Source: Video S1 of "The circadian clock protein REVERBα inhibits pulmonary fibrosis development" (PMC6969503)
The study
The authors use mice given bleomycin, a standard way to induce lung fibrosis, together with cultured fibroblasts and human lung tissue, to ask how the circadian clock behaves in fibrotic lung and whether clock components matter for fibrosis.

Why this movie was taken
It is the wild-type recording, to be compared with similar slices from mice lacking the clock gene Bmal1 in particular cell types. It shows a living precision-cut lung slice from an mPER2::luc mouse, harvested 14 days after intratracheal bleomycin (3 U/kg in the matching figure). The reporter makes light according to the level of the clock protein PER2; brighter grey means more bioluminescence. Single panel, 2.5× objective, each image integrated over 30 min; 136 frames, with the printed clock running from 0 to 67.5 h. No scale bar. The slice may contain both fibrotic and non-fibrotic parenchyma and bronchioles, but none is labelled; fibrotic areas were identified from bright-field images not shown here.

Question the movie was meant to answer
How does the PER2 signal change over about three days, and do its strength and timing differ between regions of the slice?

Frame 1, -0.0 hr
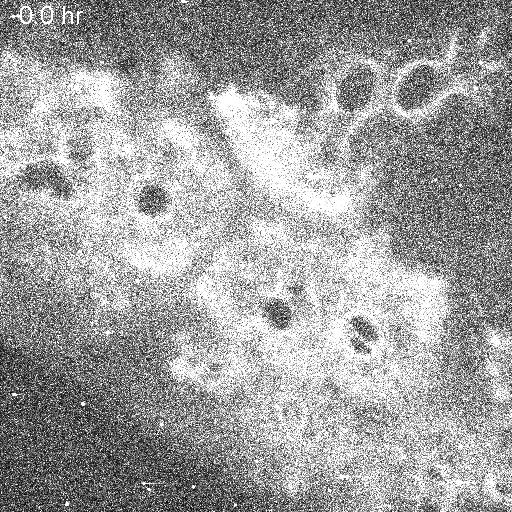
This living lung slice keeps airways, vessels, alveolar walls and, two weeks after bleomycin, probably scar rich in fibroblasts and myofibroblasts, together with macrophages, in their native arrangement. In each cell's clock, BMAL1 and CLOCK switch on the Per and Cry genes; PER and CRY proteins accumulate, enter the nucleus and repress that drive, then are degraded, completing a loop of about 24 hours. PER2 is fused to luciferase, so light follows PER2 abundance, provided cells have luciferin, ATP and oxygen. Cut off from the brain's pacemaker, the slice must rely on its own clocks, and three days should reveal whether its regions oscillate together and equally strongly.

At the start PER2 is already abundant but very uneven. Broad, dense patches glow strongly, including a wedge-shaped one, while neighbouring tissue is much dimmer. Near one edge, narrow glowing walls surround dark lumens and continue into thin branches; these are probably bronchioles, whose club cells are known from other work to have strong clocks. Other dark lumens lie within the glowing tissue. The broad patches could be fibrotic parenchyma, but denser cell packing or thicker tissue would also raise the light. One frame cannot separate a high PER2 phase from a constantly high level.

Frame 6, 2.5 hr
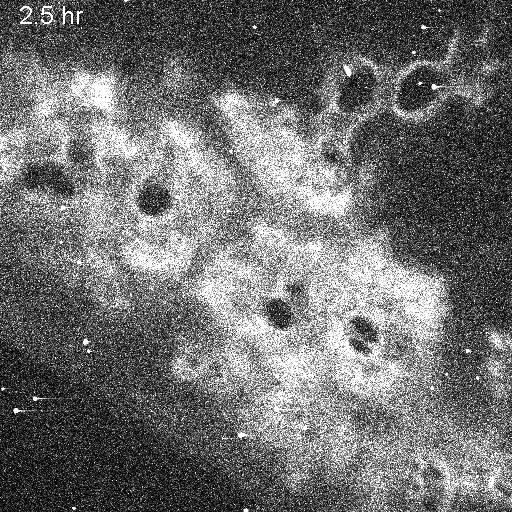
PER2-linked light from the slice is falling modestly, while its regional pattern stays the same. Areas with little or no tissue and the open lumens also darken, mostly in the first hour, so the early drop is at least partly fading background light and not PER2 loss.

Later, with that background nearly steady, the wedge's body keeps softening from near-saturated to grainy, and the tissue around the paired lumens and the block beside them fade at a similar pace. The ragged, diffuse tissue toward the slice's lower margin loses its glow at least as fast. The wedge's base, the arc-shaped patch below the single lumen and the small patch near the opposite end hold up better, but they are so bright that display saturation could hide an early fall. Where light is really dropping, cells may be losing PER2 faster than they make it: known from other work, casein kinase 1 phosphorylates PER2, marking it for the proteasome. Settling after slicing and the medium change, or shifting luciferin supply, could look the same. The probable bronchiole walls stay narrow and distinct. At about a tenth of a cycle, this slight regional difference cannot yet be called a phase difference.

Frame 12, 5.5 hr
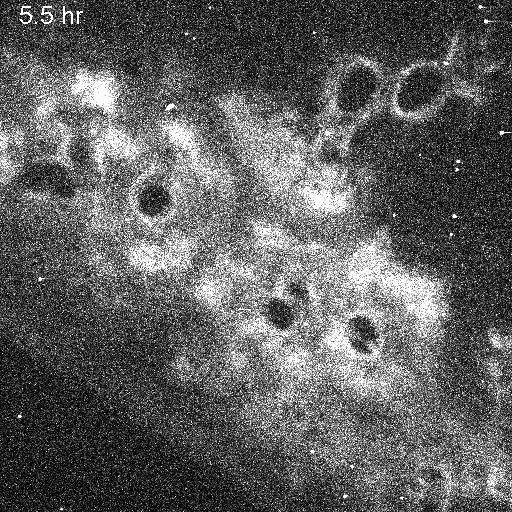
Much of the slice's parenchyma is now losing PER2 gradually, while the airway lining is not. The diffuse tissue toward the lower margin loses most, about half its light above background since 1.5 hours, and the upper wedge and the tissue between and below the paired lumens fade more slowly. Open lumens and tissue-free areas hardly darken, so fading background cannot explain this. These cells are probably past their PER2 peak, with degradation outpacing new synthesis as PER–CRY represses BMAL1–CLOCK. At the slice's thin lower margin, a settling response to cutting and fresh medium could add to the fall.

The two probable bronchioles keep bright walls, the one nearer the wedge perhaps slightly brighter, and thin glowing rims emerge around the single lumen farther in and around the paired lumens. Their epithelium may peak later than the parenchyma, though loss of surrounding glow would also unmask a steady rim. Because the walls hold their signal, a slice-wide shortage of luciferin is less likely.

Some dense patches also stay bright, including the wedge's base, the block beside the paired lumens and the small patch at the opposite end. They could be later in phase or simply have more PER2; only their later troughs and peaks can tell.

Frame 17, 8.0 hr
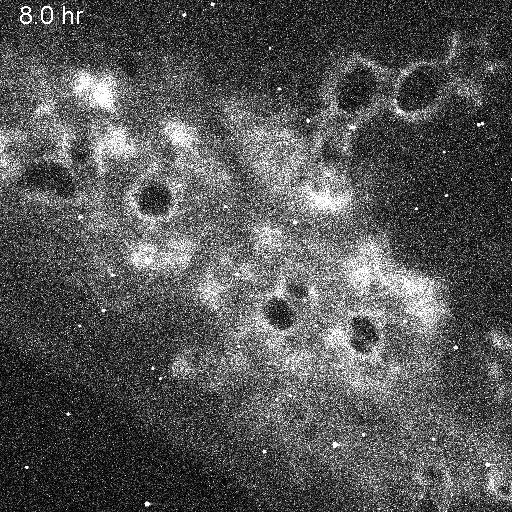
PER2 keeps falling across the slice, and the decline now reaches the dense patches that had seemed to hold. The block beside the lumens loses its solid glow, the wedge's bright base shrinks to a smaller core, and the patches below the single lumen and around the paired lumens turn grainy. The loss is gradual, as expected if existing PER2 is being degraded while PER–CRY still restrains new transcription. These patches therefore do not have fixed PER2 levels. Their apparent delay may be partly display saturation, which hides the first part of a fall from a high level, so I would weaken my earlier suggestion that they are later in phase.

The airway lining is only now starting down. The bronchiole nearer the wedge has a broader, softer wall and its neighbour a crisper one, but crispness is not timing: the farther wall has lost at least as large a share of its light. Both have lost about a quarter since 2.5 hours, against about 40 percent in the wedge's body, and rims around the single and paired lumens remain distinct. Airway epithelium still probably lags the parenchyma. Uneven luciferin supply or cell health remains possible; a later rise in PER2 would favour a clock-driven fall.

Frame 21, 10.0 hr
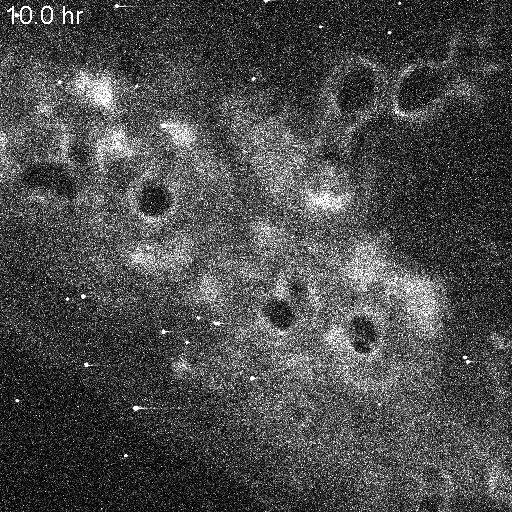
The airway lining has now clearly joined the fall in PER2. The bronchiole nearer the wedge is down to a faint, diffuse rim, its neighbour keeps a clear wall mainly along its lower arc, and the thin branches running from both are fading. Each wall has lost roughly 40 to 50 percent of its excess over the surrounding tissue, the farther one starting slightly earlier. Since these walls held nearly steady until about 6 hours while the parenchyma was already dropping, their epithelium probably turns over from peak to decline a few hours later. The rims of the single lumen and of the paired lumens are still distinct.

The parenchyma keeps losing PER2 slowly, most visibly in the wedge's body and the small patches around the paired lumens. The brightest patches, including the wedge's base and the block beside the lumens, also dim yet stay brightest, so regional ranking is largely preserved while level falls. That fits PER2 clearance under continued PER–CRY repression. With every region now falling, however, the airways no longer argue against a slice-wide loss of luciferin or cell health; only a rebound can settle that.

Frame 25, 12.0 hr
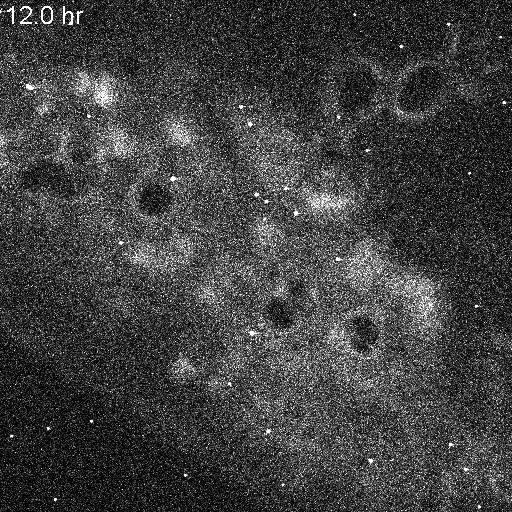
PER2 is still being cleared across the slice, about half a circadian cycle into the recording, and no region yet shows a secure rebound. The wedge's base goes from a bright core to a grainy band, its body nearly merges with the surrounding parenchyma, and the rim of the single lumen, still distinct at 10 hours, is now faint. The airway epithelium follows: the bronchiole nearer the wedge is barely outlined, and its neighbour keeps mainly a weak lower arc.

The block beside the lumens and the small patch at the opposite end still outshine neighbouring tissue, so residual PER2 or cell density differs even as levels fall. One small patch below and to the side of the paired lumens fades less than its surroundings and may be brightening slightly. Its cells could be turning toward a new rise earlier than the rest, but the change is close to the noise. As PER–CRY is depleted, BMAL1–CLOCK should probably regain activity and restart Per2 transcription.

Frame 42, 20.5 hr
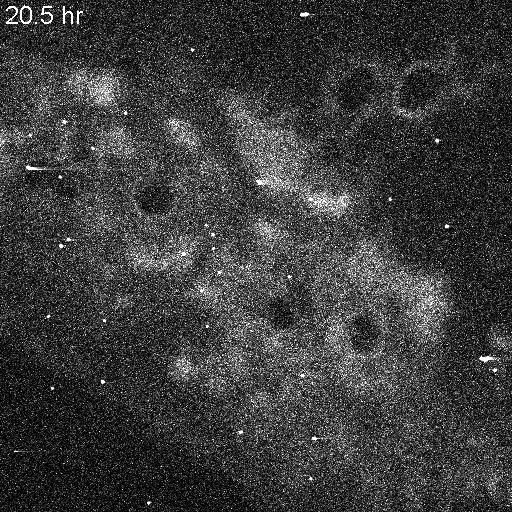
The slice's clocks have passed their trough and begun making PER2 again, so simple luciferin exhaustion or cell death no longer explains the earlier fall. The wedge's body turns first, at about 14.5 to 15 hours; the block beside the lumens, the arc-shaped patch below the single lumen and the wedge's own base follow at about 16, and diffuse tissue toward the lower margin at about 17. By 20.5 hours the wedge's body outshines its 12-hour level while its base has only regained it. Cells in the wedge's body therefore probably run an hour or so ahead in phase. The arc recovers almost as strongly; the block rises less.

Underneath, PER–CRY has probably been depleted enough to release BMAL1–CLOCK, so new PER2 now outpaces degradation. The airway epithelium is rising too: the bronchiole wall farther from the wedge turns at about 15 to 15.5 hours and has the clearer outline by 20.5, while the nearer one turns at about 16 to 16.5 and is still faint. The small patch below and to the side of the paired lumens dips only slightly, reaches its low by about 14 to 15 hours and is back above its 12-hour level, so it may run somewhat early; its swing is too small to be sure.

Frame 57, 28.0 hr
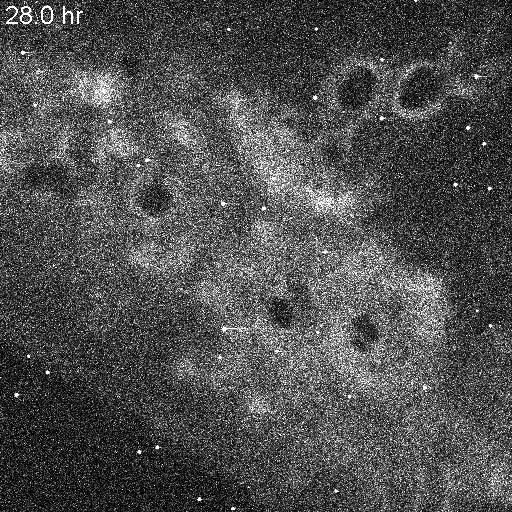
The slice's clocks are completing a second PER2 rise, and the regions reach it at different times. The small patch below and to the side of the paired lumens leads, with a shallow maximum near 22 hours. The arc-shaped patch and the block beside the lumens peak at about 24 to 24.5 hours, the wedge at about 25 to 26 and the tissue between the paired lumens nearer 27. By 28 hours the arc has faded and the wedge is starting to soften, so PER–CRY repression and PER2 degradation are probably winning there again.

The airway epithelium follows, but not as one unit. Both bronchiole walls become continuous rings, their thin branches reappear, and weak rims return around the single lumen and the paired lumens. The wall farther from the wedge crests at about 26 to 27 hours, close to the wedge; the nearer one peaks only at about 27.5 to 28.5. A lag of two to three hours is thus repeated for the nearer bronchiole, while its neighbour lags by an hour or less. Differences between airways could reflect local cell makeup or position in the slice.

Diffuse parenchyma toward the lower margin climbs slowly to about 27 hours; its jump at 28 is a brief background rise, seen equally outside tissue. The wedge's second peak is weaker than its start, perhaps because its cells are drifting out of synchrony or luciferin is declining.

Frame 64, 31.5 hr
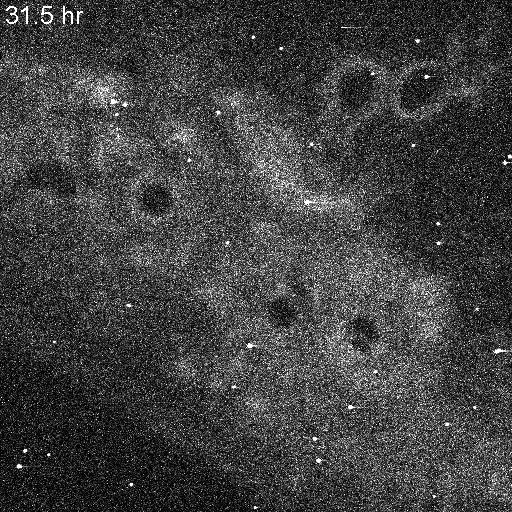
The slice's clocks are entering a second PER2 decline, staggered as in the first cycle. In the wedge PER2 keeps falling gradually: its body thins to a grainy band and its base loses its bright core. The arc-shaped patch below the single lumen almost merges with neighbouring parenchyma, and the block beside the paired lumens softens too. Degradation is probably outpacing synthesis again under renewed PER–CRY repression. The brief background rise at 28 hours is also dying away, which adds a little fading everywhere.

The airway epithelium turns later, but at two times. The bronchiole wall farther from the wedge is already falling by 28 to 30 hours and by 31.5 has lost nearly half its contrast with its surroundings, though its lower arc stays the crispest part. The nearer wall holds until about 30 hours and then softens. In the first cycle the farther wall also led, by roughly half an hour to an hour, so the order within the airways repeats. Similar softening near 8 to 9 hours suggests a period of roughly 24 hours. The rim of the single lumen still persists.

Diffuse parenchyma dims less than the dense patches, so regional contrast shrinks. It may be later in phase or oscillate more weakly; its next trough should help distinguish these.

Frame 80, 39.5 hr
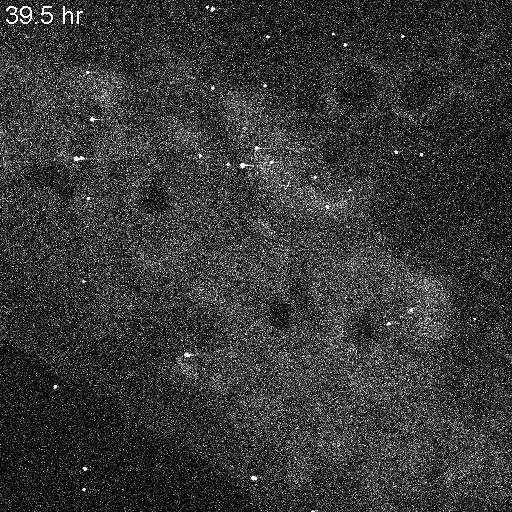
The slice's clocks are nearing or reaching their second PER2 trough, 22 to 25 hours after the first depending on region. The block beside the paired lumens levels off first, at about 37 to 38 hours, then the wedge's base and the arc-shaped patch. The wedge's body, first to turn a day ago, still edges down, though slowly after about 37 hours, so its synthesis may only now be balancing degradation. The airway epithelium keeps losing PER2: both bronchiole walls remain readable rings at 34 hours, weaken by 37 and are barely detectable by 39.5. The rim of the single lumen, which persisted at 31.5 hours, is nearly gone too.

The airway walls fall nearly to their surroundings, losing more than half their light above background since their second peak. That is a strong, well-synchronized rhythm, but not unique to them: the wedge's base and the small patch at the opposite end fall by as large a share, and the wedge's body and the block by nearly half. The residue in those patches could mean denser cells, less complete PER2 clearance or cells drifting out of phase. Diffuse parenchyma at the lower margin falls by only about a quarter, favouring a weaker collective rhythm over simply a later one. Gradual luciferin loss may deepen this trough everywhere.

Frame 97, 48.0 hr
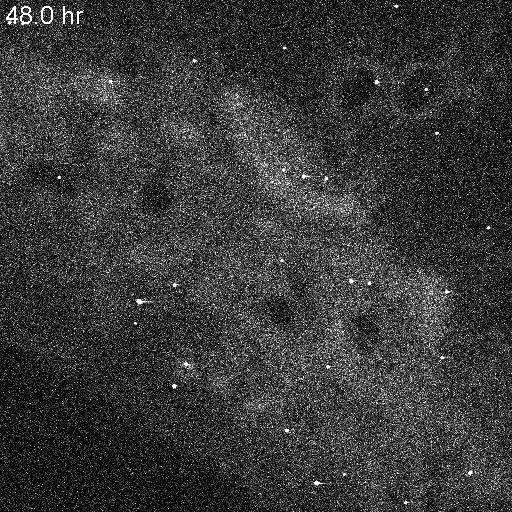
The slice's clocks have left their second trough and are making PER2 a third time, but the rise is slow and shallow, and the wedge no longer leads as a unit. The block beside the paired lumens and the wedge's base rise only a little and have already levelled off by about 45 to 47 hours. The wedge's body begins to firm by about 41 to 42 hours and is a continuous band by 46.5, yet is still gaining at 48, more than 22 hours after its previous maximum. BMAL1–CLOCK has probably escaped PER–CRY repression again in all of them, so synthesis exceeds degradation, but the body and base of one patch now run hours apart. Cells of different period, drifting without the brain's timing cues, would do this.

The airway epithelium is also regaining PER2. Both bronchiole walls, barely detectable at 39.5 hours, are thin but nearly complete rings at 48. They are faint enough that this rise alone cannot confirm their lag behind the wedge.

Diffuse parenchyma toward the lower margin hardly changes, which supports a weak collective rhythm there. The smaller swings could also reflect declining luciferin or failing cell health; total light cannot separate these.

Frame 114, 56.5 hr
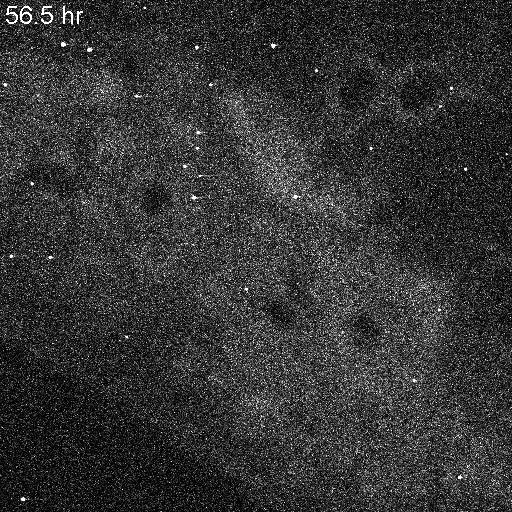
The slice's clocks are passing through a third, weak PER2 maximum and starting down again, so the rhythm persists for a third day with smaller swings. The block beside the paired lumens and the wedge's base, at their highest before 48 hours, lose light slowly and then more clearly after about 50, though the block keeps a visible edge. The wedge's body crests only at about 50 to 52 hours and the small patch at the opposite end near 50; both then fall. The body therefore still stands out at 56.5 hours partly because it turned later. PER–CRY repression and PER2 degradation are probably gaining the upper hand in all these regions.

Both bronchiole walls stay readable rings until about 53 to 55 hours and are softer by 56.5. Similar softening came near 8 to 9 and 30 to 31.5 hours, which supports a period near 24 hours. The nearer wall crests at about 52 hours and the farther one at about 49, so the airway lining is later than the base and the block, but no longer clearly later than the wedge's body. These crests are broad and the rings close to the noise.

Diffuse parenchyma changes little, consistent with a weak collective rhythm.

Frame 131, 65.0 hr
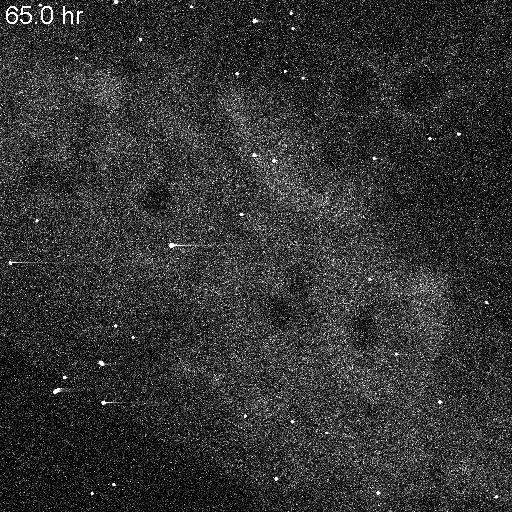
The slice's clocks are sinking toward or reaching a third PER2 trough. The wedge stays a fairly clear band until about 61 hours, then thins and turns grainy by 65, with its base no longer standing out. The airway epithelium follows as before: both bronchiole walls remain readable rings to about 59 to 61 hours, then fade until little more than their dark lumens is left. Renewed PER–CRY repression probably lets degradation outpace synthesis again, though with swings this small, declining luciferin could account for part of the fall.

The block beside the paired lumens stops falling earlier, at about 58 to 60 hours, some 21 to 22 hours after its previous low, and keeps its outline to the end. Having also crested hours before the wedge's body, its cells probably remain ahead in phase, perhaps on a slightly shorter period, and synthesis there may already balance degradation. Denser packing or more residual PER2 could also keep it visible. Diffuse parenchyma dims slightly and evenly, adding no sign of a strong collective rhythm there.

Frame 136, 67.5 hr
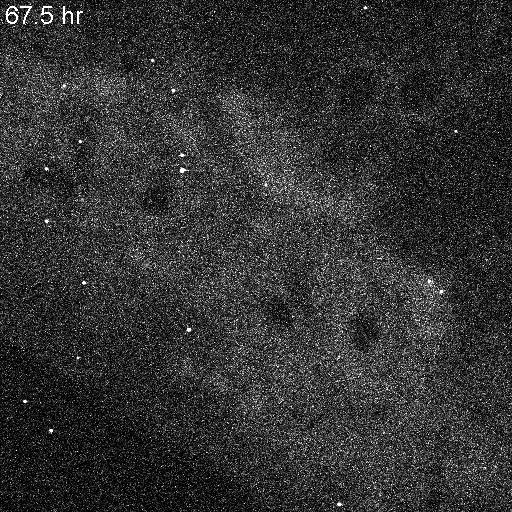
The slice's clocks are at or near their third PER2 trough, but not all regions are in the same place. The block beside the paired lumens and the small patch at the opposite end now glow slightly more than at 59 to 63 hours, by about 5 to 7 percent above background, while tissue-free areas stay level. Synthesis has probably begun to exceed degradation there. The arc-shaped patch below the single lumen may be gaining too, though within the noise. The wedge's body has levelled off without a rise, and the airway epithelium stays low or still sinks, its walls barely distinct around dark lumens. Gains this small suggest, but do not establish, a fourth rise.

Over three days, PER2 rises and falls with a period near 24 hours in the airway walls and in dense tissue alike; diffuse lower-margin parenchyma swings weakly after its first fall. The bronchiole nearer the wedge lags the wedge by two to three hours in the second cycle, its neighbour by an hour or less, and the wedge's body itself slips several hours behind its base by the third. Shrinking swings could reflect such loss of synchrony, luciferin loss or failing cell health. Without the bright-field map, the wedge and the block beside the paired lumens cannot be assigned to fibrotic tissue, nor their brightness separated from cell density.

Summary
Each cell in this slice runs a feedback loop: BMAL1–CLOCK drives Per and Cry transcription, PER–CRY represses it, and degradation of these proteins lifts the repression. The PER2–luciferase fusion reports PER2 abundance, provided luciferin, ATP and oxygen suffice. PER2 starts high, but fading background contributes to the drop over the first hour. Diffuse lower-margin tissue and the wedge-shaped patch fall early; the probable bronchiole walls hold until about 6 hours, then follow. After troughs at about 15 to 17 hours, PER2 rises again, so exhausted reagent or dead tissue cannot explain the first fall. Second maxima come at about 24 to 26 hours in the arc-shaped patch, the block beside the paired lumens and the wedge, about 26 to 27 in the bronchiole farther from the wedge and about 28 in the nearer one. A second trough comes near 37–41 hours. The weaker third maximum is spread out: about 46 hours in the wedge's base and the block, 49 to 52 in the wedge's body and the airways. By 60–67.5 hours PER2 is low again, with a slight upturn in the block and the small patch at the opposite end. Swings shrink throughout, through drifting synchrony, falling luciferin, failing health or a mixture.

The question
Partly answered. PER2 rises and falls with a period near 24 hours for almost three damped cycles. Its level differs regionally: the wedge and other dense patches are brightest at 0 hours, and the wedge and block remain visible at 67.5. Timing differs modestly: at 8 hours the wedge's body has faded while airway walls have only begun to, and the nearer bronchiole peaks two to three hours after the wedge in the second cycle, its neighbour an hour or less. Strength differs too: between the second peak and trough the airway walls, the wedge's base and the opposite patch lose more than half their light above background, diffuse lower-margin parenchyma about a quarter. The third cycle is faint and its crests broad, so its timing is less secure. Luciferin uptake can itself alter apparent amplitude and phase in some cell types (PMC5117186). Without the bright-field map, cell-density correction or control slices, the movie cannot show that fibrosis causes these differences.

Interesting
The wedge is probably not one synchronized unit. Its body and base peak together at about 25 hours, but the base crests near 46 hours and the body near 51. Cells with different periods, or different cell types, could drift apart this way. Confidence is moderate, because the third crest is shallow. Longer recording with pixel-by-pixel phase maps, then staining for αSMA, PDGFRα and macrophages, would test this.

Most lumens carry a rhythmic rim, but not all. Besides the two probable bronchioles, the single lumen and the paired lumens show rims at about 6 to 10 hours and weaker ones near 28; the large crescent-shaped lumen near the opposite end shows none. It may be a vessel. In other lung slices, disabling REV-ERBα and REV-ERBβ in bronchiolar epithelium disrupts PER2 rhythms in the bronchioles but not the parenchyma (PMC5983347), so rhythmic rims plausibly mark airway. Confidence is moderate for the difference, low for identity. CCSP and CD31 staining of the recorded slice would decide.

Regional contrast shrinks: by 67.5 hours lower-margin parenchyma approaches the wedge's brightness. Dense tissue may desynchronize, or lose luciferin, oxygen or viability faster. Confidence is moderate for the trend, low for the cause. Fresh luciferin, a constitutive luciferase control, a resynchronizing dexamethasone pulse and single-cell imaging would separate these.

